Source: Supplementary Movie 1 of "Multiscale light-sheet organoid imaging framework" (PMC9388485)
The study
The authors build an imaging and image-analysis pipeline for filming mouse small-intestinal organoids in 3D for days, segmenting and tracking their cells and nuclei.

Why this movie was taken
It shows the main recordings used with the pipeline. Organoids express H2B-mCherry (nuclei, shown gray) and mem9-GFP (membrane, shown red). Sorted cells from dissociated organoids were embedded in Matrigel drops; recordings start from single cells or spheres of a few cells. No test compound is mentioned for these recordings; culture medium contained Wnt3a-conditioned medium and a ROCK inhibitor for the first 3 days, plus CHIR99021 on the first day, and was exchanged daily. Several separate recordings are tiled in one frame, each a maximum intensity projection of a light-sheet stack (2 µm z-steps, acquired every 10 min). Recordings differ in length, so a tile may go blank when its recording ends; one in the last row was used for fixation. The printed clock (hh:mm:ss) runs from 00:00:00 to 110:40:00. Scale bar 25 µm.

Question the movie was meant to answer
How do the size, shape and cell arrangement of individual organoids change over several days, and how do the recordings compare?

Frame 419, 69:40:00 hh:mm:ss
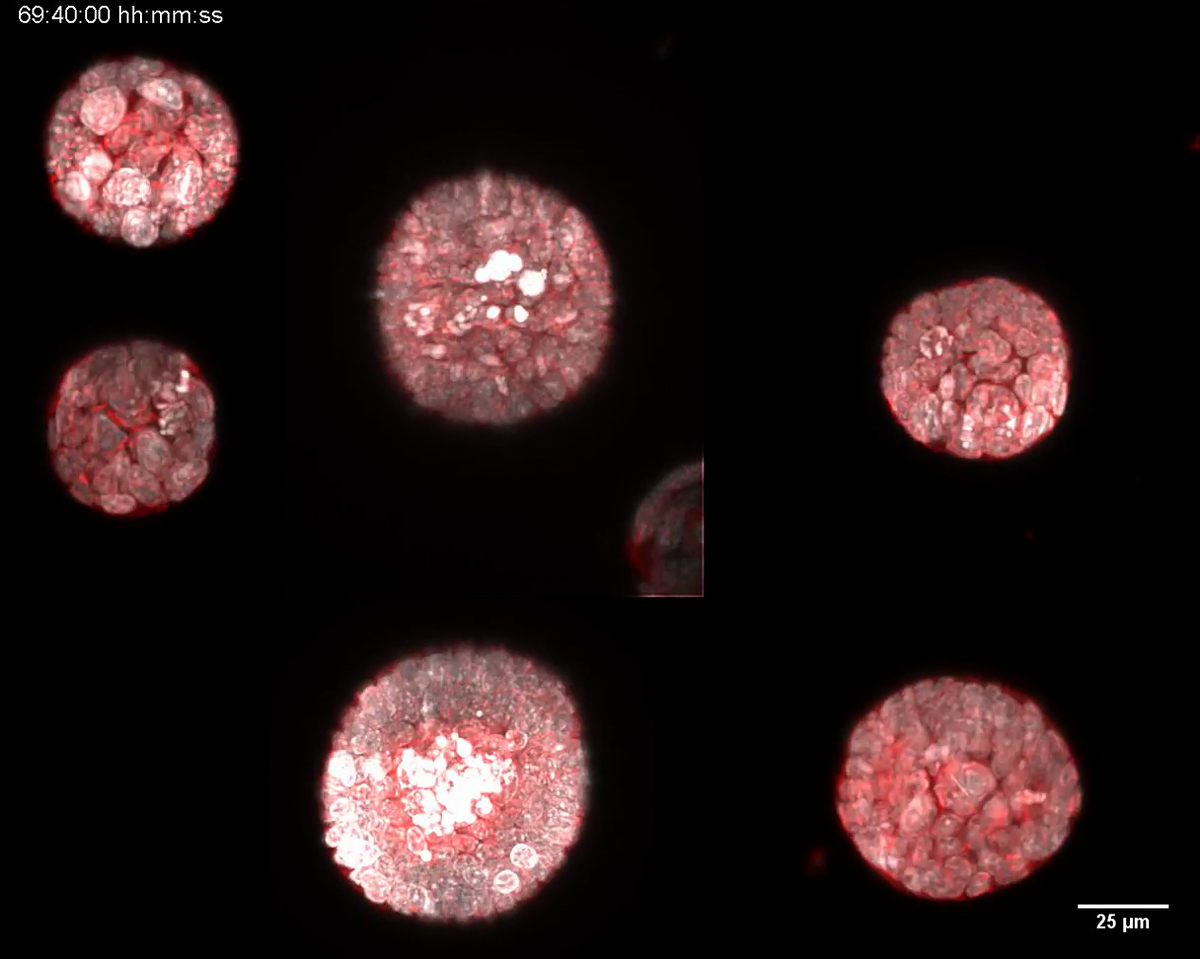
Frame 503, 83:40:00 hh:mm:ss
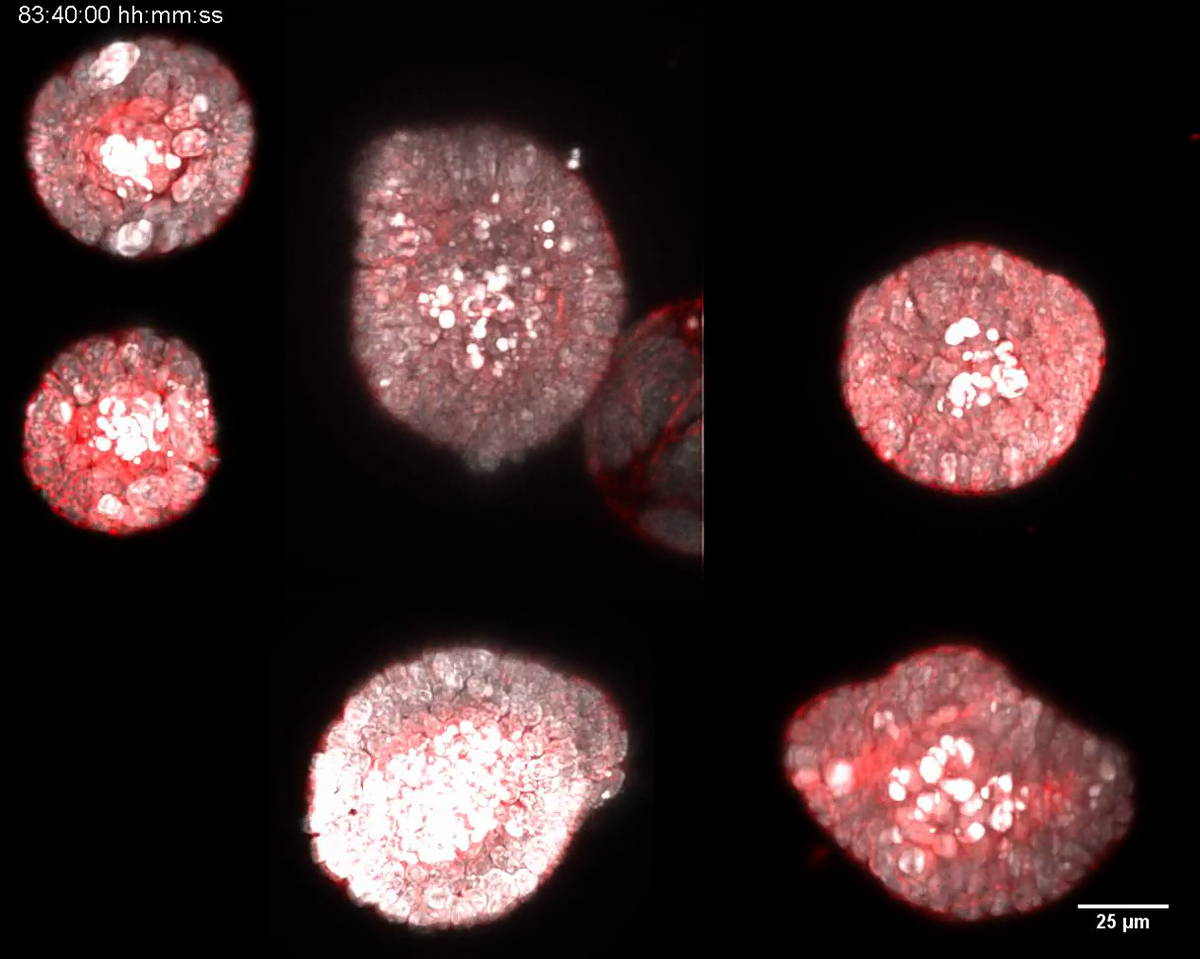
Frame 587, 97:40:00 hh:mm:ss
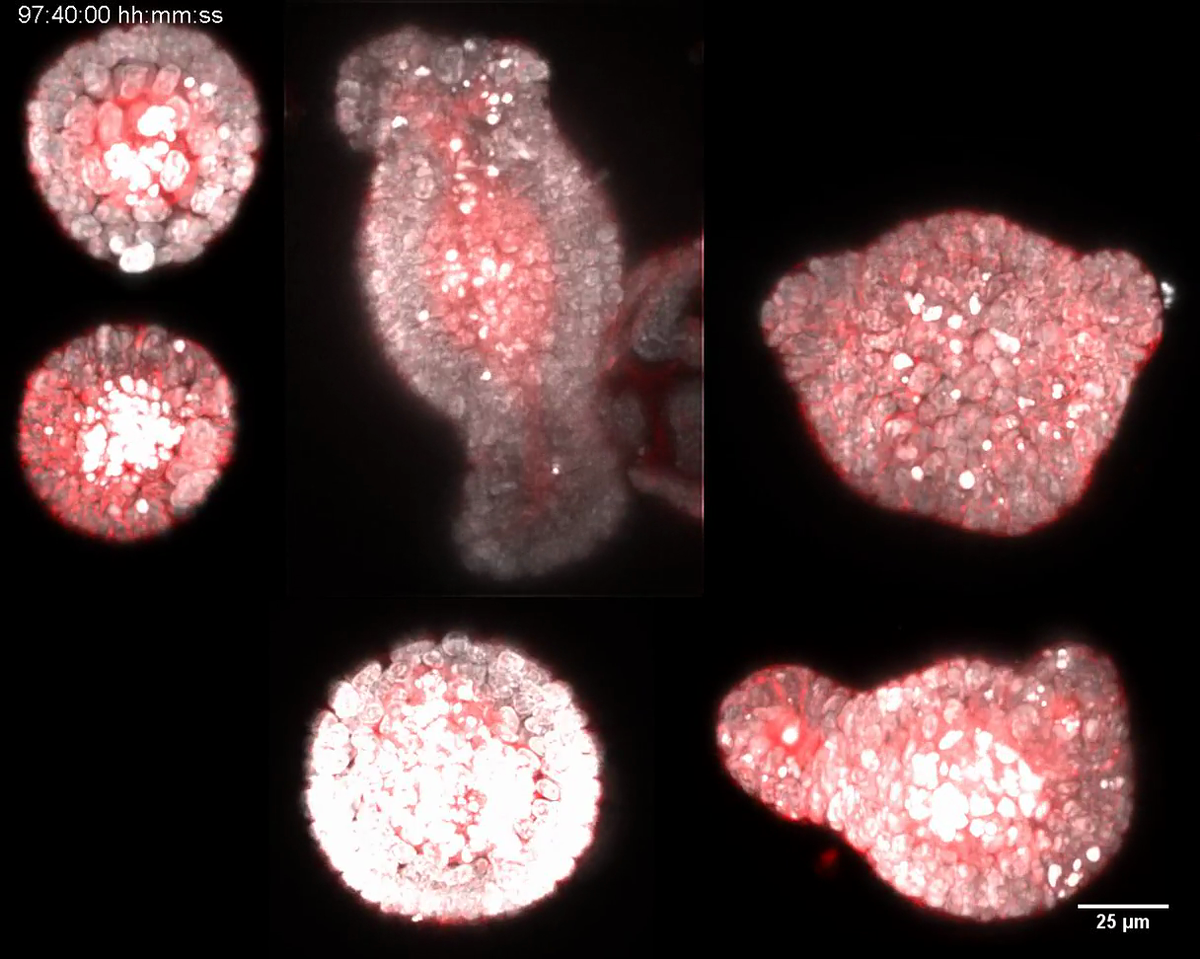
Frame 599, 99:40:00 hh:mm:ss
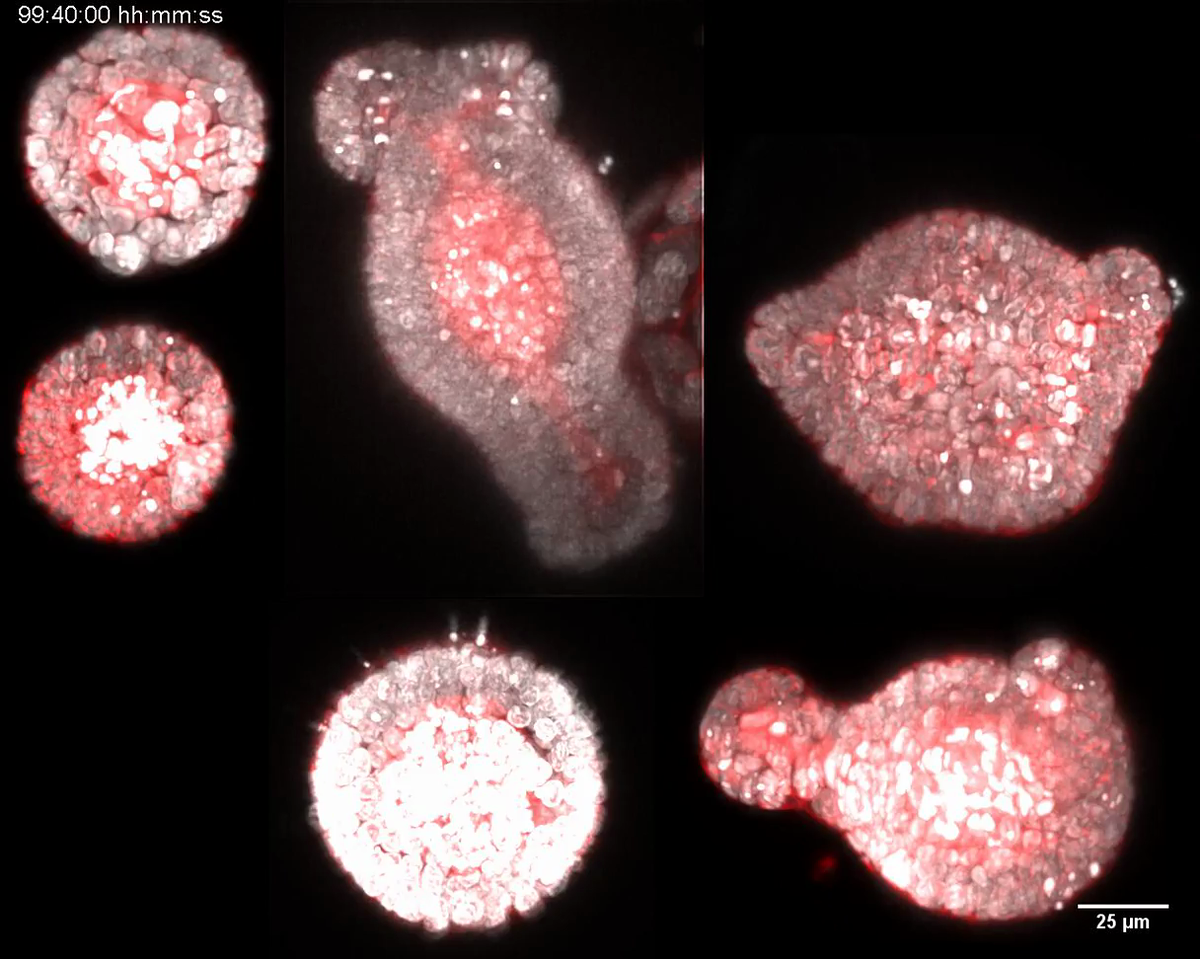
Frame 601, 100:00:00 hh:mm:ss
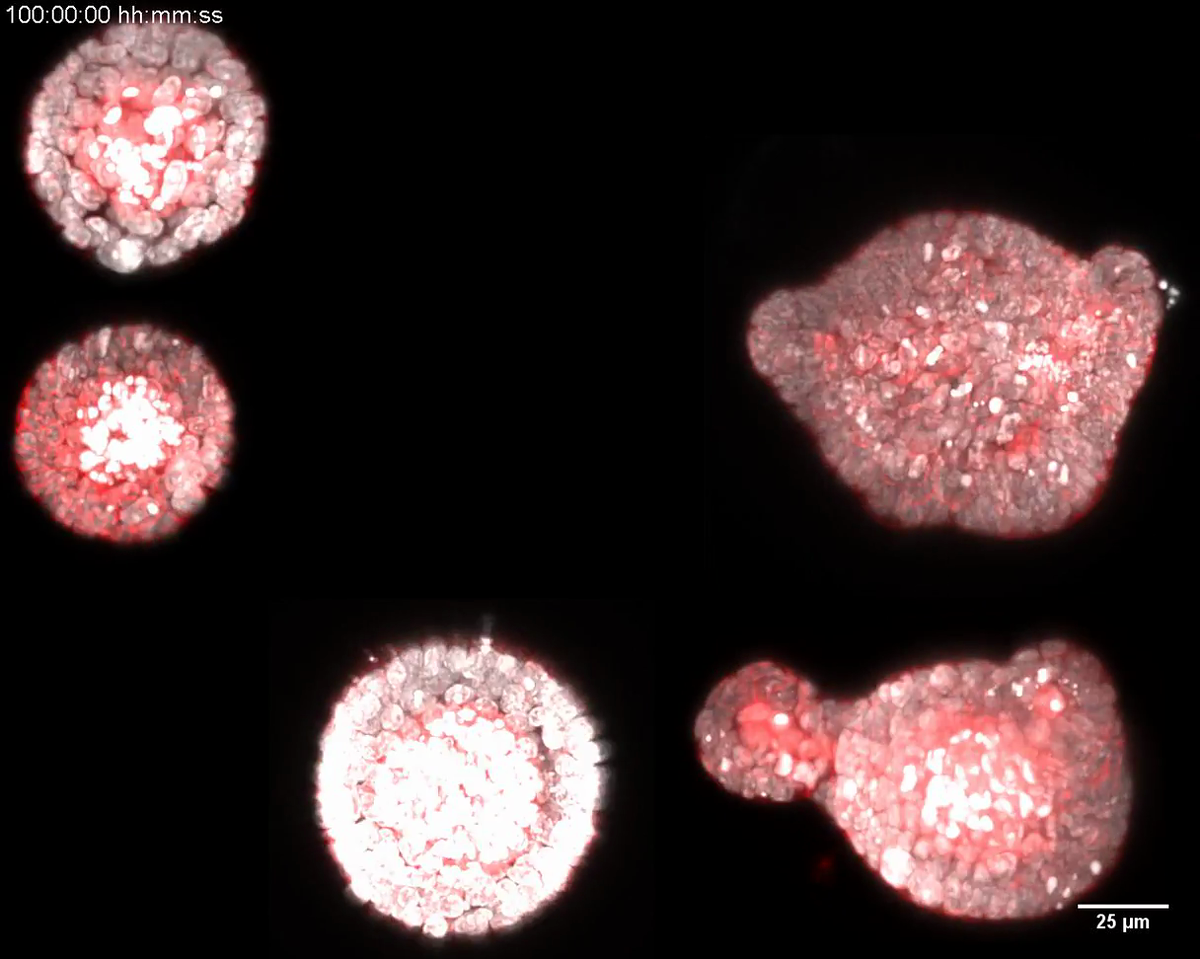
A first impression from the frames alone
Bud regions are already H2B-dim when they first protrude, so late dilution cannot be the whole explanation. Seen: the first outward lobe of the lower-right clone at about 79 h is visibly dimmer in H2B-mCherry than the body, and the big sphere's bulge is about half as bright as its rim while still new. Established: H2B is long-lived, so repeated division can dilute it. Inference: the future bud cells may already be a faster-cycling or lower-expressing subset before any shape change, so H2B intensity could be an early readout of crypt prepattern. Thinner tissue in projection or a lower reporter expression state could also give this.

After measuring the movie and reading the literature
New organoid buds are not generally H2B-dim
Of seven new bulges measured in four mouse gut organoids, three were dimmer than the body in the nuclear marker and four were not; in two of the three dim ones the membrane colour fell at least as much, so an early mark of the future crypt is not shown and uneven imaging is the likeliest, though untested, cause.

The decisive test, integrated H2B in tracked 3D nuclei corrected for depth and illumination, could not be run: only rendered projections and one optical-section movie are available. What follows separates counts from cause.

The first reader proposed that bud regions are already dim in H2B-mCherry when they first protrude, so a future crypt might be marked before any shape change. I compared each lobe with the rest of its organoid's rim, in H2B and in mem9-GFP, for seven lobes in four organoids.

Three of seven lobes were dim at emergence: the two named (lower-right right lobe, 0.84; big sphere, 0.49) and the middle organoid's bottom bud (0.73). Four of seven were not. Among them is the left bud of the same lower-right organoid, brighter than its body at 1.29, which Fig. 5g labels as the bud. The two enterocysts, without buds, have sectors at 0.76-0.83 of their median, so 0.84 is ordinary unevenness. Dimness is therefore seen, but it is not a general property of new buds in this movie.

In two of the three dim lobes the membrane reporter fell at least as much (0.76 and 0.46), which H2B dilution alone would not predict. Movie 4, apparently the same lower-right organoid, shows nuclear H2B of 154 in the left bud and 93 in the right lobe, with membrane signal of 62 and 15. I infer uneven illumination or scattering, which the authors describe for this setup. Several measurements go against a purely optical account. A bright sector (145) with low membrane (18) adjoins the dim lobe; rough area-times-mean values do not single out the lobe; nuclear texture is not reduced at emergence; and H2B and membrane correlate clearly in only three of six tiles.

The big sphere is the one H2B-dominated case: membrane 0.89, sharp nuclei, and dimness that moves with the bulge. There, body H2B rises from 91 to 173 while membrane stays near 50, and bulge-side H2B falls from 126 to 79 with membrane falling from 91 to 38. Relative to membrane, the ratio goes from about 0.79 to 0.59. Slower-cycling body cells, brighter clones or lower reporter expression could each give this; none was tested. Its sector was dim before protrusion, but the tissue was probably rotating, so the same cells were not shown to be dim earlier.

No bud-versus-body H2B comparison was found in the main figures and text passages read or the supplement passages; supplementary figure images were not seen. The nearest opened paper, PMC9708068, tracks the same reporter in formed crypts. The observation is real for two selected lobes; the prepattern reading is not supported.

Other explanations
(1) Bud precursors faster-cycling or lower-expressing before shape change. For: big-sphere sector 0.63 with membrane 0.96 at frames 401-429, before the bulge is visible at about 475-481. Against: 4 of 7 lobes are not dim; a noisy texture-rotation estimate suggests other cells occupied that sector earlier. The needed backtracking was not possible. About 10%.
(2) Body cells accumulate H2B, so the bud looks dim by comparison. For: 1 of 1 big sphere, body H2B rises 91 to 173 with membrane 52 to 49. Against: lower-right body H2B does not rise over frames 403-523 (107 to 97); bulge-side H2B also falls, 126 to 79; no cycle lengths. About 40% as a contributor in the big sphere.
(3) Clonal or ploidy mosaic. For: bright large nuclei by frames 275-341 and a bright left rim from about frame 361 in the big sphere. No lineage available; about 30% as a contributor there.
(4) Fewer nuclei along z lower a maximum projection. May contribute to all lobes; does not explain the Movie 4 section, nor big-sphere H2B 0.49 with membrane 0.89.
(5) Bleaching of H2B: unlikely as the sole cause, since loss is local and the big-sphere body rises.
(6) Saturation: real in the big-sphere body; understates rather than creates the contrast.

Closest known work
Nearest opened: PMC9708068 (passages). Same: H2B-mCherry in mouse intestinal organoid crypts, cells tracked; non-dividing cells lie away from the crypt bottom; some tracks lost to scattering. Differs: already formed crypts, and the passages read give no H2B intensity prepattern. PMC9388485 (source, opened): same recordings, reports that surviving failed-division progeny are not in crypts and that light-path problems occur; no bud H2B comparison in the parts read. PMC3380033 (abstract only): label-retaining Paneth-like cells in the lower crypt in vivo; a retention design, not constitutive H2B at bud emergence. Left as new: only an unexplained H2B-specific deficit in 1 of 7 lobes.

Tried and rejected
Angular kymographs for six tiles. Patch correlation of H2B and membrane: 0.66 lower-right, 0.74 middle, 0.43 upper-right, 0.02 and -0.16 enterocysts, -0.28 big sphere; so a shared optical loss is not general. Blur as the cause at emergence: not supported in the right lobe. Movie 4 segmentation: 819 detections in 21 frames of one organoid, nuclei recur and watershed areas are rough, so integrated H2B is not relied on; it does not cleanly follow the lobe. Rotation tracking in the big sphere is noisy. The lobe sectors were chosen by eye from the kymographs. Six searches found no direct match.

